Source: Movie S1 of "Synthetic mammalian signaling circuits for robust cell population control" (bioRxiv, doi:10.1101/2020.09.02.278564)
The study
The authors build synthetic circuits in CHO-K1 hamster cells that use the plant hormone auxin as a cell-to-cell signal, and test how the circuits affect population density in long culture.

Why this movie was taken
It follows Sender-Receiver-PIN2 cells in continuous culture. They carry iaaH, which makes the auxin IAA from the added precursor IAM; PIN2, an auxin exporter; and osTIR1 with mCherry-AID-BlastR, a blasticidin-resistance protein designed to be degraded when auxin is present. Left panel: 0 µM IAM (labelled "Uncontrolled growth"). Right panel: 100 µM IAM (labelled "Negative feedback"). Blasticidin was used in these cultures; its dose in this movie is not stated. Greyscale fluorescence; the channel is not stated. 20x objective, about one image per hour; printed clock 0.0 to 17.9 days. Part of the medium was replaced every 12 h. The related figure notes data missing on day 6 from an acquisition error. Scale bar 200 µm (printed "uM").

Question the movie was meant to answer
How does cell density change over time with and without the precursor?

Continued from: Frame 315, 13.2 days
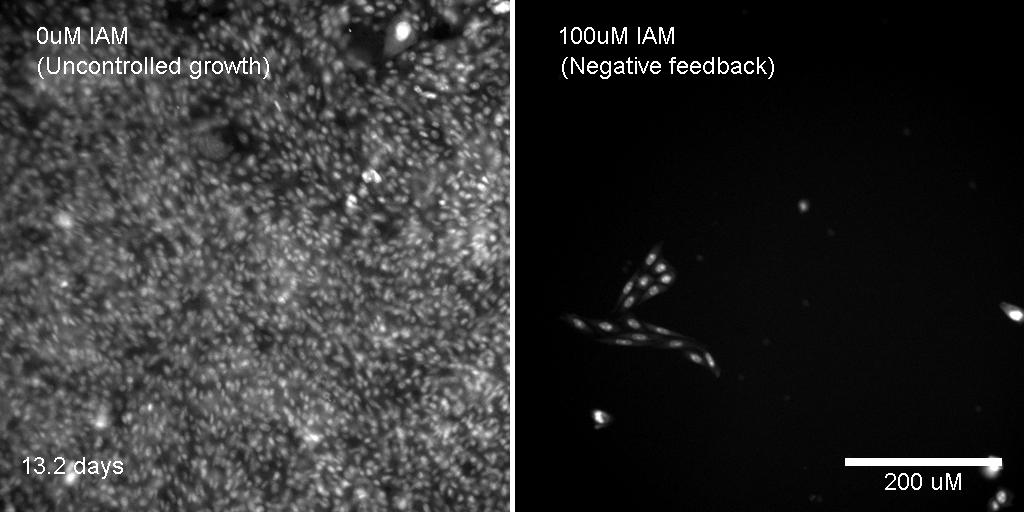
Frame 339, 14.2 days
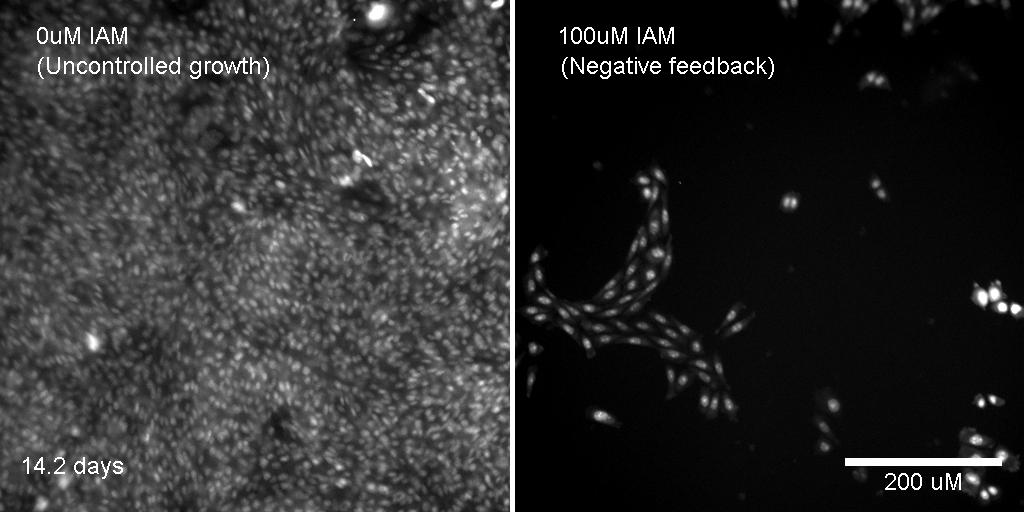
Under IAM, regrowth is now spread across several founders rather than confined to one colony. The main newcomer colony rises from about 14 to more than 40 nuclei in a day, close to the early unsupplemented pace. Tight nuclear pairs appear at its tips, and its branches extend across empty substrate. The edge arrival becomes two cells by 13.5 days and about four by 14.2; the isolated round cell, which could have passed for a dying body, shows two nuclei by 13.9. Cells that settled near 13.7 days also pair up, while others enter from beyond the field.

So many dividing founders fit a medium-wide fall in IAA that lets BlastR recover, but one resistant clone shed and resettled would look the same. The stressed newcomer spreads without yielding separate daughters, so recovery is uneven.

Without IAM, density holds; small gaps open and shift, and neighbours crowd the giant cell near the field edge.

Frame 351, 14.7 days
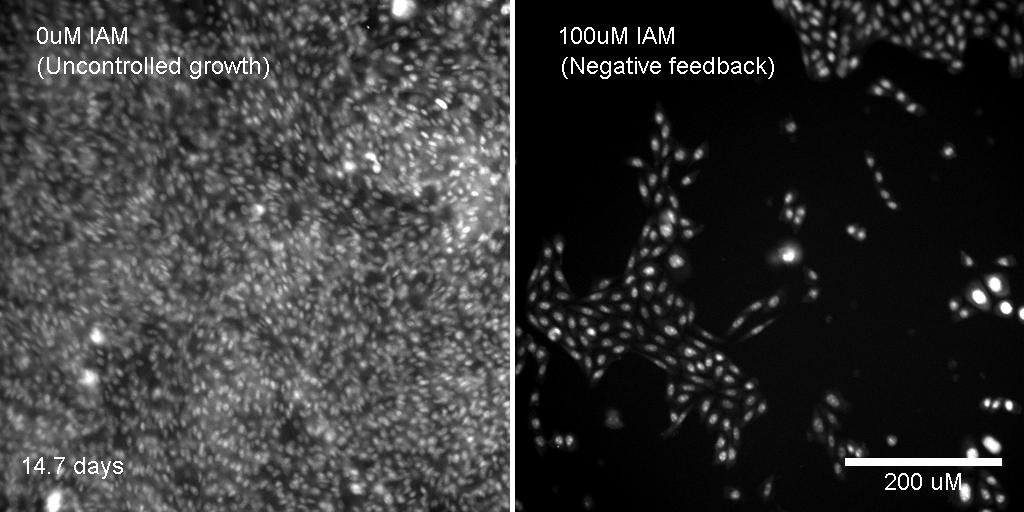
The IAM population is now in full regrowth, with no sign yet of the feedback biting again. The main colony goes from more than 40 nuclei to roughly 100 in half a day, at least the early unsupplemented pace. Many nuclei round up or form close pairs around 14.4 to 14.5 days, a partly synchronous burst of division, perhaps because these cells share recent ancestry. The daughters flatten and fan out, turning narrow strands into a broad sheet. A second large colony advances in from beyond the field, and small founders reach about four nuclei each. More producers should raise shared IAA again, but BlastR must fall before blasticidin can act, leaving room for another overshoot.

The stressed newcomer compacts, then becomes haze by 14.7 days, probably dying. A neighbouring pair vanishes as other bodies appear, again half a day after the last exchange, fitting disturbance by medium replacement.

Without IAM, the sheet holds its density while cells stream around shifting sparse patches.

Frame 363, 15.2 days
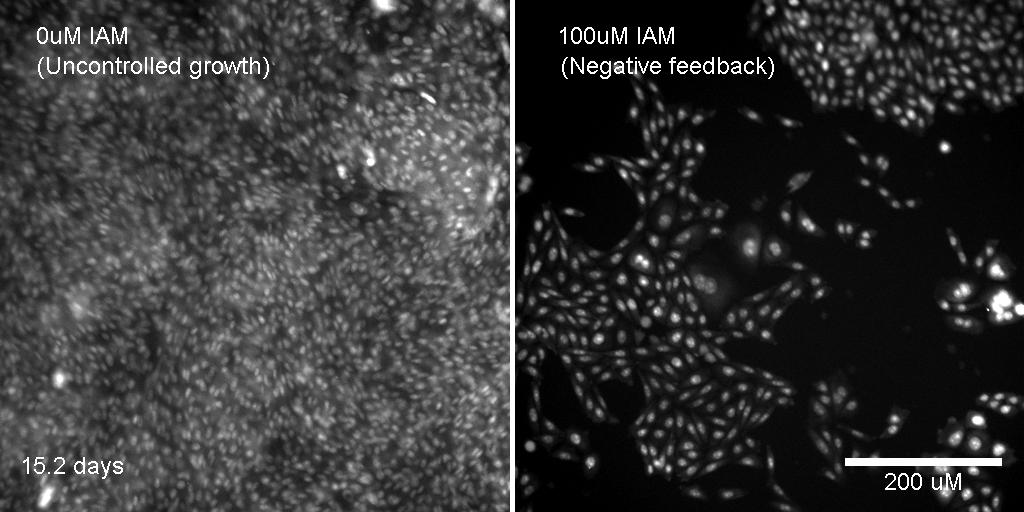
Under IAM, the population is still dividing at full pace, so shared IAA has not yet cut BlastR enough for blasticidin to slow it. The main colony roughly doubles to about 200 nuclei in half a day, helped by cells merging in from beyond the field, and the second colony advances as a packed sheet. Mitosis is clearest in the small founders: around 15.1 days cells round up and their nuclear signal spreads through the cell, as expected when the nuclear envelope breaks down, then it returns in paired daughter nuclei. The chain of four becomes about eight and a nearby pair becomes four.

Not every cell divides cleanly. At the main colony's edge, a large cell rounds up near 14.9 days, then flattens as one giant cell with an apparently double nucleus, probably failed cytokinesis. Beside it, another giant has arrived ready-made: a large bright body that settled at 14.7 days flattens within hours into a very broad cell with a smaller partner, so some giants come from elsewhere. A separate bright round cell never spreads.

Without IAM, density holds; one bright body fades to haze, probably a dying cell.

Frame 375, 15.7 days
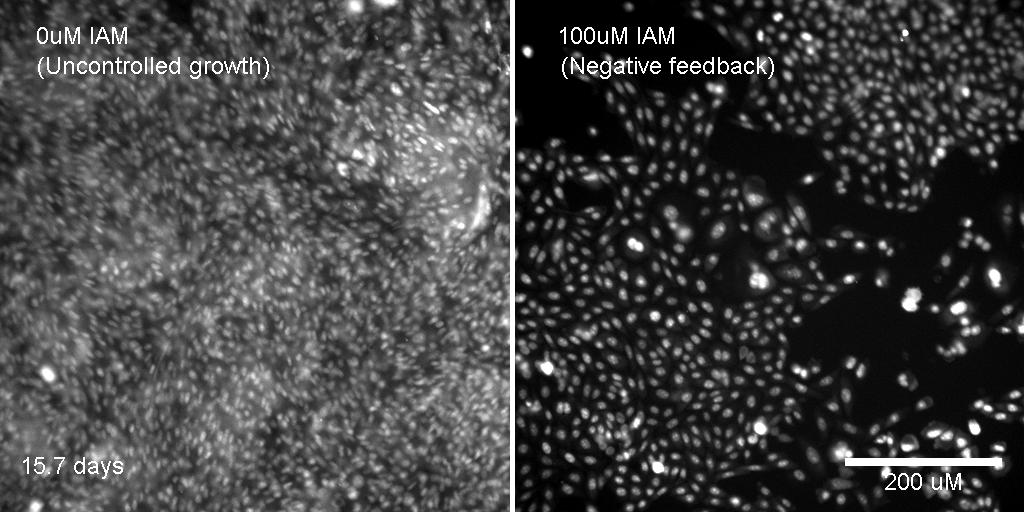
Under IAM, the population is still expanding, but the first hint of renewed stress may be appearing. The main colony roughly doubles again, filling its internal gaps, while the second colony advances and absorbs the small founder chains by about 15.6 days. Then, within an hour or two, many cells look rounder with less visible cytoplasm, and the right-hand cluster partly rounds up and breaks into bright clumps. Shared IAA may be lowering BlastR again, since small, round nuclei also preceded the collapse at 7.2 days. But crowding, or disturbance by medium replacement about half a day after the last exchange, could look the same.

Giant cells can still enter mitosis: one spreads its nuclear signal through an irregular body at 15.5 days, then several separate nuclei of differing size occupy its place, probably after multipolar division. Its neighbour keeps a many-lobed nucleus, which brightens and compacts by 15.7 days.

Without IAM, density holds; a bright curved band near the edge may be local piling or lifting.

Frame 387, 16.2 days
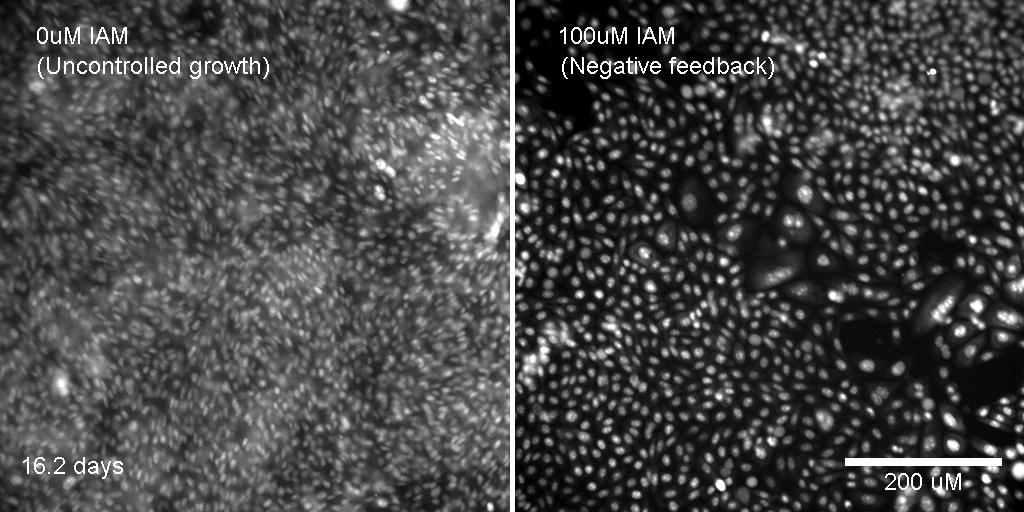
Under IAM, the population nears confluence and has shaken off the apparent stress, so the rounding I flagged at 15.7 days was not renewed collapse. Cells bordering the gap flatten and re-spread within about 5 to 7 hours, fitting brief disturbance by medium replacement. The two colonies then join and close most of the remaining gaps by division and migration. Rounded cells with diffuse signal suggest continuing mitosis. The field now holds about 900 nuclei, half as many again as the roughly 600 at which the first population began to thin. With more producers, shared IAA should be climbing, but any fall in BlastR is not yet visibly restraining density. The feedback may simply lag, since one field does not report the whole medium, or these cells may be less sensitive than the first.

The bright clump beside the gap also survives: it spreads into a giant cell with a row of nuclei or nuclear lobes, probably after failed divisions. A giant cell in the central group rounds at 15.8 days, then flattens with one elongated nuclear mass by 15.9, suggesting exit from mitosis without separating daughters.

Without IAM, the sheet stays dense, with only local rearrangement.

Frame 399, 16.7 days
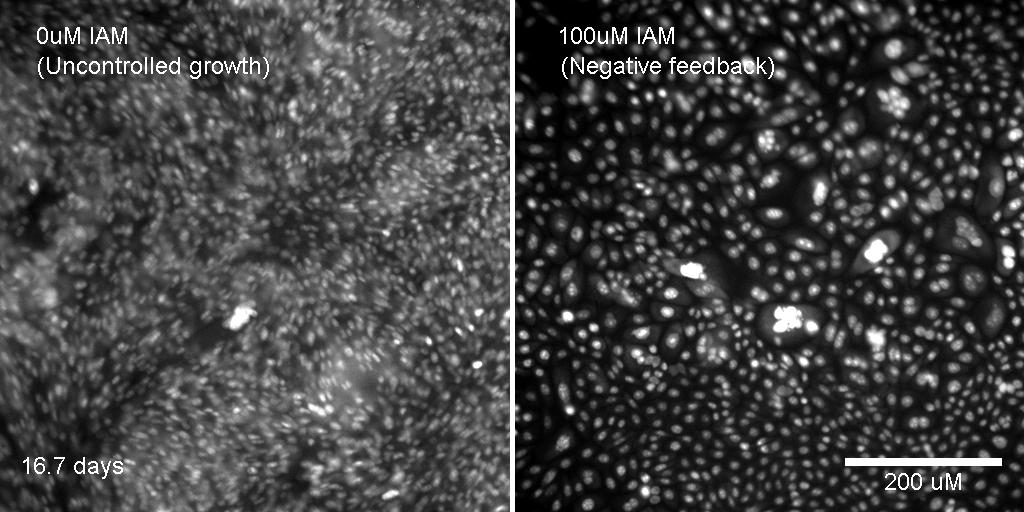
Under IAM, the population completes its second expansion to confluence, with no collapse yet. Between 16.2 and 16.6 days cells migrate and divide into the remaining gaps, nuclei pack more closely, and bright clumps suggest local piling. Beside the central giant cells, one cell rounds with diffuse nuclear signal near 16.4 days and two nuclei soon lie in its place, probably a completed mitosis. The field reaches about 1,250 nuclei, twice the first population's peak, so shared IAA should be at least as high as before the first crash if other areas filled similarly. BlastR loss and blasticidin killing may still be lagging, or these cells may have escaped. The giant cell with a row of nuclei draws them into a compact clump, probably squeezed by neighbours or becoming stressed.

At 16.7 days almost every cell differs in both conditions within about an hour, so a different region has come into view; the looser packing and many giant multinucleate cells under IAM are not evidence of sudden loss. Giant cells are common in this region, but how far failed division extends beyond it is unknown.

Without IAM, the sheet stays dense until the shift; the newly visible clump beside sparse substrate may be local detachment.

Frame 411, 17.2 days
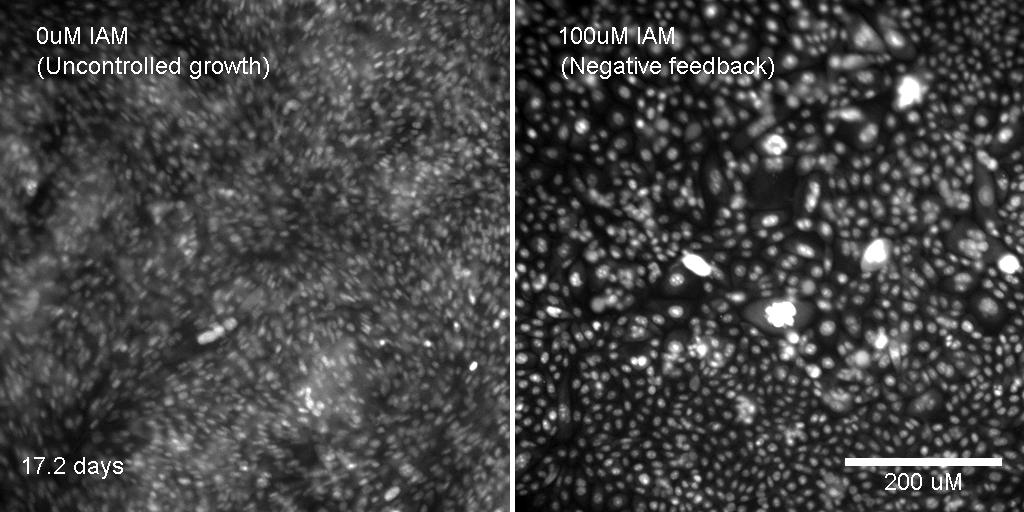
Under IAM, the population keeps packing after its second expansion, so the feedback still shows no visible brake. Between 16.7 and 17.2 days, nuclei become more tightly spaced, and scattered round cells with diffuse nuclear signal suggest continuing mitosis. Even this more loosely packed region rises from about 800 to nearly 1,000 nuclei, above the roughly 600 at which the first population, never fully confluent in its field, began to thin. It is a different region, so the comparison is only approximate, but BlastR may still be sufficient, or less sensitive cells may have taken over.

Giant cells repeatedly attempt division without clearly separating. One forms two rounded bodies at 16.8 days and is a single cell again by 16.9, probably regressed cytokinesis. Another rounds at 17.0, then shows clumped nuclei and elongates. The upper one draws its many nuclei together and rounds near 17.1, then becomes irregular, either mitotic or stressed.

Without IAM, density holds. The clump I suggested was detaching instead rounds, then lies flat as a short row of nuclei, so it remains attached.

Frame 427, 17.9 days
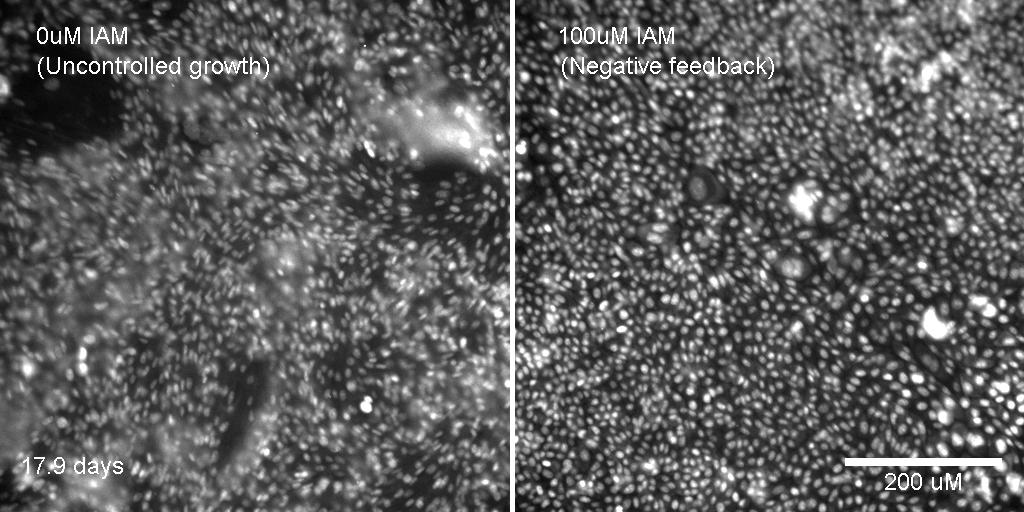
Without IAM, the overcrowded sheet starts to come apart. From 17.3 days both conditions again show the region followed until 16.7, recognisable by its mound and giant cells, so this mound is the piling suspected near 15.7. A small gap opens by 17.4 days, and by 17.5 to 17.7 cells beside the mound thin out while it becomes a thick, blurred mass with a sharp edge, leaving sparse, elongated, aligned nuclei alongside, as if the upper layers had contracted and peeled back. At 17.7 days a large hole and a slit then open within about an hour, about when medium replacement was due, and clearer nuclei elsewhere suggest a thinner sheet. Contractile tension and weakened adhesion probably strain it; fluid disturbance may have torn it. So unrestrained growth also ends in cell loss, without added IAM.

Under IAM, the same region is denser than before, about 1,650 nuclei against 1,250, and apart from a small gap at the field edge it stays packed to the end. No second crash is seen, despite more than twice the density at which the first thinning began. Less sensitive cells could explain that, or IAA build-up and killing may need longer. Two multinucleate giants round up by 17.8 days; one re-forms clustered nuclei by 17.9, probably another failed division. Giants are few here, so their abundance between 16.7 and 17.2 days was patchy.

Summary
Each cell's iaaH turns IAM into IAA and PIN2 exports it, so IAA in the medium should report crowding. IAA then lets osTIR1 target mCherry-AID-BlastR for destruction, exposing cells to blasticidin. Without IAM, founders doubled about every 14 hours, closed the field by about 5.3 days and plateaued as a crowded, probably multilayered sheet with some cell turnover. That sheet thinned beside a growing mound from about 17.4 days and tore at 17.7. With IAM, the field peaked near 600 nuclei at 6.0 days, fell to about 400 by 6.8 and collapsed by 7.6. A cluster that settled at 8.2 days grew to about ten nuclei, stalled and was gone by 13.2. Cells that settled at 11.2 days divided by 11.5, regained a roughly 14-hour doubling time and neared confluence by 16.2 to 16.6 days, reaching about 1,650 nuclei without thinning. Delayed feedback explains the first overshoot and crash and could explain regrowth. In other mammalian cells AID-tagged proteins fall within hours of adding auxin [PMC7659001], so the lag probably lies mostly in IAA build-up and slow killing. Neither IAA nor BlastR was measured, and regrowth beyond the first peak could also reflect escape; resistance to AID through degron mutations or reduced OsTIR1 is known in other mammalian cells [PMC13325307]. About 6 to 8 hours seem to be missing near 6.1 days, so later clock times probably understate elapsed time.

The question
Partly answered. Without IAM, density rises to a plateau, then falls locally: sparse at 0.0 days, packed at 9.6, 12.2 and 15.2, and torn at 17.9. With IAM, it rises, crashes and rises again: two small groups at 9.6 days, few cells at 12.2, expanding colonies at 15.2 and a packed sheet at 17.9. The contrast is clear, but IAM did not hold a steady low density, and one cycle does not establish sustained oscillation. In the study's longer Movie S2, a regrown negative-feedback sheet that had closed by about 18.9 days was sparse again by 20.9; here only about 1.3 days follow closure, so the missing second crash is not decisive. One field per condition, cells settling from elsewhere, overlapping nuclei and a different region in view from 16.7 to 17.2 days limit counting. Missing controls leave IAM or IAA toxicity and escape unresolved.

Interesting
First, the regrowing colony came from cells that settled in empty substrate at 11.2 days and divided within about six hours. Settling is fairly certain; their origin is not. They could be recovered sensitive cells or a resistant clone. Re-expose them to IAM and blasticidin, measure mCherry-AID-BlastR and sequence the circuit.

Second, giant multinucleate cells occurred in both conditions, and some under IAM rounded, then flattened without separate daughters (14.9 and 16.9 days). Failed cytokinesis is likely, without requiring IAM; whether blasticidin contributes is unknown. Image membrane and chromatin markers with and without blasticidin, and measure ploidy.

Third, the crowded sheet without IAM piled into a mound from about 15.7 days, thinned beside it after 17.4 and opened holes within about an hour at 17.7. Partial detachment is fairly clear, and the uncontrolled sheet in Movie S2 also later forms bright mounds and holes. Contractile tension, weakened adhesion or medium exchange could cause it. Compare gentle perfusion with replacement, inhibit myosin and strengthen the substrate coating.

